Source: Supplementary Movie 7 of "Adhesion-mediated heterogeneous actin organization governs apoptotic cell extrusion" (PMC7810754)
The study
The authors use a UV laser to trigger apoptosis in single cells of MDCK (dog kidney epithelial) monolayers and examine how neighbouring cells, their actin and their adhesions to each other and to the substrate take part in removing the dying cell.

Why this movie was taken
It belongs to traction force experiments over circular non-adhesive patches of different sizes, here 15 µm in diameter, where cells cannot attach to the substrate. Grey is GFP-actin (confocal); the study mixes labelled and unlabelled cells, so some cells may look dark. Arrows are traction forces on the soft, fibronectin-patterned substrate, calculated from bead displacements. Arrow colour gives cos(θ) relative to the patch centre: +1 (red) points towards the centre, -1 (blue) points away. The white circle is not explained in the text but matches the patch in size. Single panel; printed clock 0 to 93 min, 32 frames, so about 3 min apart. Scale bar 10 µm.

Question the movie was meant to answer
Where and in which directions do cells exert force on the substrate around a dying cell over a non-adhesive patch, and does this change over time?

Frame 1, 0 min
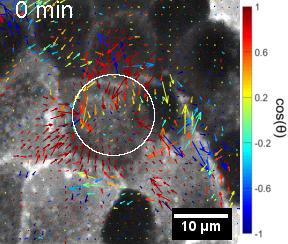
This is an MDCK monolayer stretched across a 15 µm disc to which cells cannot attach. Cells anchor through integrins to the surrounding fibronectin, while cadherin junctions link their actomyosin into a tensed sheet. In epithelia generally, neighbours remove a dying cell by crawling beneath it with lamellipodia, which grip the substrate and tend to pull it backward, away from the cell, or by tightening an actomyosin cable at the shared junctions, which can pull anchored substrate inward. The patch denies crawling cells a foothold, so the experiment asks which forces remain.

At 0 min the sheet already pulls inward around much of the patch. Tractions point toward the centre beneath the strongly GFP-actin-labelled cells on its left and lower flanks, and, more densely and less uniformly, along its upper edge. The right flank is mixed, with tangential and outward forces near a bright cell border. Tractions are weak in the middle of the patch, as expected without adhesion; those just inside its upper and left rim may reflect limited force resolution or imperfect patch edges.

A moderately labelled cell appears to span the patch, with no obvious shrinkage or continuous actin ring. The inward pull is therefore probably mostly tension borne by the bridging tissue, although early contraction cannot be excluded.

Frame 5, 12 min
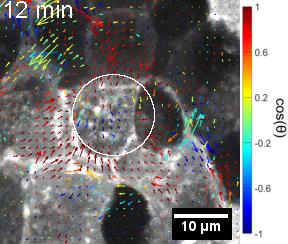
The cell over the patch is now contracting, and its neighbours are closing in, yet the pull on the substrate has eased rather than risen. Its lower margin withdraws to about the patch edge, and its cytoplasm becomes brighter and more punctate in GFP-actin. The unlabelled cell on its right broadens from a sliver into a rounded cell overlapping the patch, so neighbours can advance over ground they cannot grip, probably drawn along by intact junctions.

GFP-actin builds up first along the left border, from about 3 min, then along the lower and right borders by 9–12 min. The signal facing the unlabelled neighbour probably belongs largely to the shrinking cell's own cortex. Other work shows that caspase-cleaved ROCK1 drives forceful apoptotic contraction (PMC8087448). Elsewhere the neighbours may contribute. The ring is still uneven.

Tractions stay inward on the left and lower flanks and become more orderly above, but they weaken: arrows around the patch cover only about half the area they did at 0 min. Early contraction is therefore not matched by a growing inward pull. The strong opening forces may be resting sheet tension that relaxes as the cell begins to fail, or a disturbance soon after irradiation. Small outward vectors appear within the patch; their origin is unclear.

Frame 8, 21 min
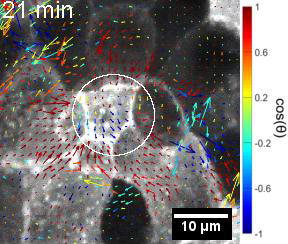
The dying cell is now shrinking inside the patch, and its neighbours follow its retreating borders across ground they should not be able to grip. Its profile loses roughly a third of its area between 12 and 21 min. Its left and lower edges move in by roughly 2–3 µm, while its upper and right edges shift less. GFP-actin brightens along nearly the whole outline by 18–21 min. The bright border facing the unlabelled neighbour supports contraction of the dying cell's own cortex; neighbours could add actin elsewhere. The early band on the left lay largely outside this border, probably in the neighbour, and disperses as the inner rim brightens.

The lower-right neighbour sends a rounded bulge between the dying and unlabelled cells. The dying cell's concave sides suggest that neighbours advance between anchored corners, rather than one taut circular cable closing.

Inward traction persists below and to the left and becomes more coherent beneath the bulging neighbour, with no outward reversal there. The right flank stays mixed. Outward vectors beneath the dying cell roughly double in cover as it contracts, so they are not flicker. They could be residual attachment or an artefact of computing force beside a strongly loaded edge.

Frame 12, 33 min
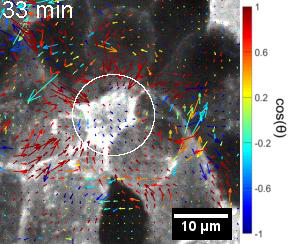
The dying cell keeps contracting, now mainly from its upper left side, where its edge slopes inward and the dimmer neighbour follows. Its interior brightens in GFP-actin until rim and cytoplasm are hard to separate, levelling off by about 27 min, consistent with actin being packed into a compacting cell. Its corners stay drawn out, so it is still attached and has not been extruded.

The lower-right neighbour widens its bulge and, by 33 min, occupies ground that the unlabelled cell held, either displacing it or sliding beneath it. The junction between the two lower neighbours brightens up to the dying cell's tapered tip, probably reflecting a loaded or reinforced contact, although part may be the dying cell's own tail.

Inward traction now recovers and spreads. It strengthens most along the upper edge and at the upper left, where inward arrows roughly double in cover between 21 and 33 min, and it grows in the left neighbour farther from the patch. Just outside the right edge, inward arrows also begin to appear among mixed ones from about 30 min. Meanwhile the outward vectors beneath the dying cell shorten after 27 min. The neighbours thus pull harder after most of the shrinkage has occurred, which fits active tension passed through junctions better than passive stretching by the shrinking cell.

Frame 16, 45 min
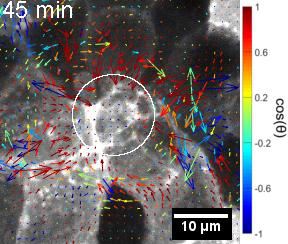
The dying cell stops simply compacting and takes on a rounder, lobed shape, probably as apoptotic blebbing begins and part of its body leaves the confocal plane. Its packed GFP-actin interior dims progressively from 36 min, leaving a mottled core with rounded compartments and bright nodes by 45 min. The concave lower-right border becomes irregular, so which lobes are blebs and which are neighbour protrusions is unclear. Actin disassembly could also dim the core, and complete extrusion is not shown.

GFP-actin persists in a thick left band and at the lower-left corner, suggesting that contacts there remain reinforced. On the right, a thin actin-rich border now runs from the dying cell's edge to the outer junction and cuts the unlabelled cell's profile in two. A small oval is left inside the patch and a dim area below it; the oval may be that cell's remnant or a protrusion of it.

Inward traction becomes more widespread but less even. It stays coherent above, spreads to the near right flank from 36 min among conflicting forces, and weakens along the lower edge after a brief 36 min surge. Outward vectors appear at the upper left by 45 min, so outward pulling by crawling cells cannot be excluded. Vectors over most of the patch fade further.

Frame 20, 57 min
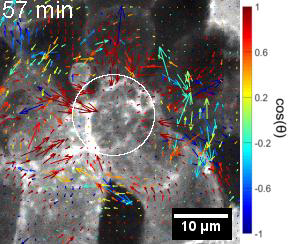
The dying cell's profile stops shrinking and re-expands within the patch, from roughly 65–70 to about 90 µm², so the neighbours lose ground they had covered. Its irregular lower-right border smooths into a thin, curved GFP-actin rim by 51–54 min that lies farther out than the old concave edge and is fainter at 57 min. The dim, mottled interior suggests that its cortex is relaxing or swelling after contraction, although a rounded body shifting through the confocal plane would look similar. Extrusion is still not evident.

Actin is remodelled unevenly around it. The thick left band thins to a narrow line, while the lower-left corner stays bright, so contact there probably remains reinforced. The left neighbour shows a brief actin burst at 51 min that leaves a small ring at 54 min. A rounded profile outside the upper-left rim sharpens by 57 min; it could be an apoptotic fragment or a neighbour's protrusion.

Inward traction on the near right flank peaks at about 51 min and then eases, while it converges strongly at the upper left, with some vectors reaching inside the patch. Farther right, outward forces grow from 48 min, so cells there pull away from the patch. Inward pull thus outlasts visible shrinkage, favouring active neighbour tension over the dying cell's contraction alone, but not every nearby cell joins it.

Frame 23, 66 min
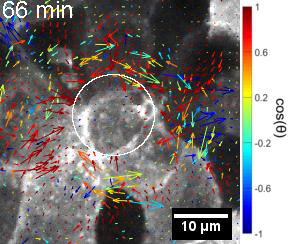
The neighbours resume closing, now mainly from above. The dying cell's upper border retreats by roughly 2 µm, and the dim upper neighbour follows over ground it should not be able to grip. The dying cell becomes a smooth, nearly circular profile with a dim interior, but it still fills much of the patch, so it is not yet out of the sheet.

GFP-actin rebuilds around it. The left band rethickens into a curved crescent from 60 min, so its earlier thinning was temporary, and the lower-right rim thickens by 66 min. On the right, a bright rim of actin gathers around the small dim oval, which shrinks within it. The two crescents face labelled neighbours, while the border facing the dim neighbour stays faint. This suggests that neighbours are building much of a still incomplete actomyosin cable. The lower-left corner breaks into patches, perhaps as its actin redistributes.

The rounded upper-left body moves away from the border, making an apoptotic fragment more likely.

Inward traction persists at the upper left and returns at the lower-left rim. Above the patch, it becomes mixed with tangential forces by 66 min, as expected if tension also runs along the border; tangential tractions also accompany closure of larger non-adhesive gaps in keratinocytes (PMC4309897). Farther right, outward forces persist.

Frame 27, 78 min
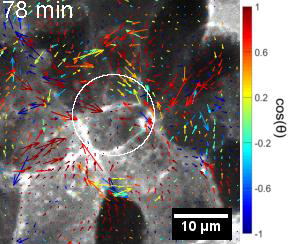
The neighbours now close a near-continuous GFP-actin ring around the dying cell, filling the gap left at 66 min. The border facing the dim upper neighbour brightens from 69 min and forms a sharp band by 72–75 min, then moves about 2 µm inward from its 66 min position while the lower border hardly moves. On the right, the bright rim around the small dim oval shrinks into one compact node by 72–75 min, so the oval disappears from this plane. The smooth circle becomes a lens drawn out between the left crescent and this node. These corners probably mark junctions where cable segments are anchored, so the ring closes unevenly. The dying cell's cortex may still contribute. Its interior loses its mottling, perhaps as its body leaves the focal plane, but complete extrusion is not shown.

The junction running from the lower-left corner brightens, probably loaded by the cable. Inward tractions persist there and become more coherent beyond the upper right rim, while outward forces farther right subside. At the upper left, strong inward vectors reappear inside the patch by 75–78 min, and others appear at the right-hand node. In keratinocytes, traction peaks on both sides of a non-adhesive gap's edge (PMC4309897), so these may accompany closure, although resolution or new adhesion could explain them. Outward forces also appear farther left, so crawling cannot be excluded.

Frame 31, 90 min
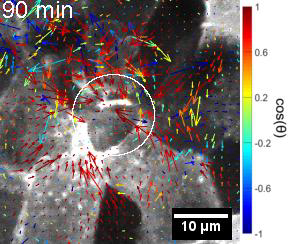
The neighbours now reinforce parts of the actin ring rather than drawing it closed. Along the upper border, GFP-actin condenses into a thicker, shorter bar from 81 min, but this border stops advancing and slips back by up to about 1 µm toward the upper neighbour. The left crescent and lower-left corner merge into one dense mass. The right-hand node fades from 84 min and is gone by 87 min, so the ring becomes uneven again. The cable is probably contracting against a load, perhaps a counter-pull from the upper neighbour, although actin may simply be accumulating. The dying cell's dim profile remains, so extrusion is still not shown.

Patchy GFP-actin appears behind the bar, probably in the upper neighbour. An actin cluster in the left neighbour is transient.

Inward tractions become concentrated below the lower-left mass and, by 90 min, along the upper patch edge. They also strengthen around the right-hand corner and reach inside the patch there, even after the node's actin is lost, so a bright node is not needed for force to be transmitted at that corner. Outward and tangential forces near the left flank persist. Inward pull on several sides favours cable tension passed to anchored neighbours. Forces farther above and to the right remain mixed; vectors inside the patch could reflect limited resolution or new adhesion.

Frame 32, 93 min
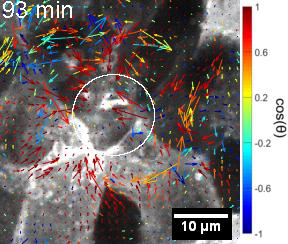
The neighbours redistribute actin along the dying cell's borders and the junctions that anchor them, without visibly finishing closure. The dense lower-left GFP-actin mass opens into two arms, one along the dying cell's left border and one along the junction between the left and lower neighbours. The lower-right border straightens between the lower edge and a right-hand patch of actin that is bright again, slightly closer to the dying cell than the earlier node. This straightening fits a border under tension between intermittently reinforced anchors. The upper bar splits into a short fork, perhaps as bundles separate or slide, although one frame cannot show whether this lasts.

Inward tractions still converge on the lower-left junction, now reinforced from below, while those just inside the upper patch edge weaken. Forces farther above remain mixed, and oblique or outward forces appear at the lower right.

The movie ends with the dying cell's profile still present, at roughly half its 12 min area, so extrusion is not shown. Traction has not subsided either, as would be expected if tension had been released by completed closure. Sustained, uneven inward pull best fits junctional tension passed to anchored neighbours; crawling outside the patch remains possible.

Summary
The epithelium can pull on a dying cell only through junctions to neighbours anchored outside the patch, because cells over it should have no foothold. Inward traction already exists at 0 min, before visible shrinkage, so resting sheet tension, very early contraction or a disturbance contributes; it then eases until about 9–12 min. Between about 12 and 33 min the dying cell contracts from roughly 130 to 75 µm², its GFP-actin brightens, and neighbours follow its borders over the patch. Inward pull rises again mainly after most of this shrinkage. From 36 to 57 min the interior dims, and the profile becomes lobed, then re-expands to about 90 µm², probably through blebbing, cortical relaxation or movement through the focal plane. From 60 min GFP-actin rebuilds at the borders, first beside labelled neighbours and then along the upper border, forming a near-continuous ring by 78 min. This is probably largely a neighbour-built actomyosin cable. Between 81 and 93 min actin condenses at the upper bar and lower-left junction, but the upper border stops advancing. The dying cell's profile is still present at 93 min, at about 60 µm², so extrusion is not shown.

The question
The movie answers this partly. Cells pull mainly inward at the left, lower and upper patch edges from the start. The pull first weakens, with arrows around the patch covering about half the area at 9–12 min that they did at 0 min, then recovers by 36 min and stays high. It strengthens at the upper and upper-left edges by 33 min, spreads to the near right flank from 30–36 min, peaking there around 51 min, and concentrates below the lower-left junction and at the right-hand corner late (81–93 min). No general switch from outward to inward force appears, unlike large non-adhesive gaps in keratinocytes, where edge forces first point outward (PMC4309897). Mixed or outward forces farther right, strongest at about 48–69 min, leave crawling possible. Vectors inside the patch are uncertain. In the companion movie on a 10 µm patch, tractions rise and then subside as the patch closes; here they do not subside, consistent with unfinished removal. Arrow area is only a proxy for force, and without an arrow-length scale, an undisturbed control or repeats, force magnitudes and their cause remain unresolved.

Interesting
1. Actin builds up twice, in the dying cell by 21–27 min and around it from 60 to 78 min, separated by a re-expansion. The dying cell may contract first and neighbours take over later. Confidence is moderate, since ownership of border actin is ambiguous. In the companion α-catenin-knockdown movie, actin gathers beside a caspase-positive cell that nonetheless stays in place, so actin build-up alone does not show removal. Label actin differently in dying and neighbouring cells, and image in depth.

2. The lower-left junction gathers dense actin and converging traction by 90–93 min. It may be a multicellular anchor that makes closure uneven. I am fairly confident of the association, but not of causation: at the right-hand corner, inward traction persists when the actin node is lost. Cut each with a laser, measure recoil and closure, and image vinculin.

3. Beneath the unlabelled cell below the first-row neighbours, traction is mostly tangential at 21 min but mainly inward by 78–93 min. Tension may spread to a second row, although force blurred from adjacent cells could mimic this. Confidence is low to moderate. Map stress across many patches, with and without α-catenin in neighbours.

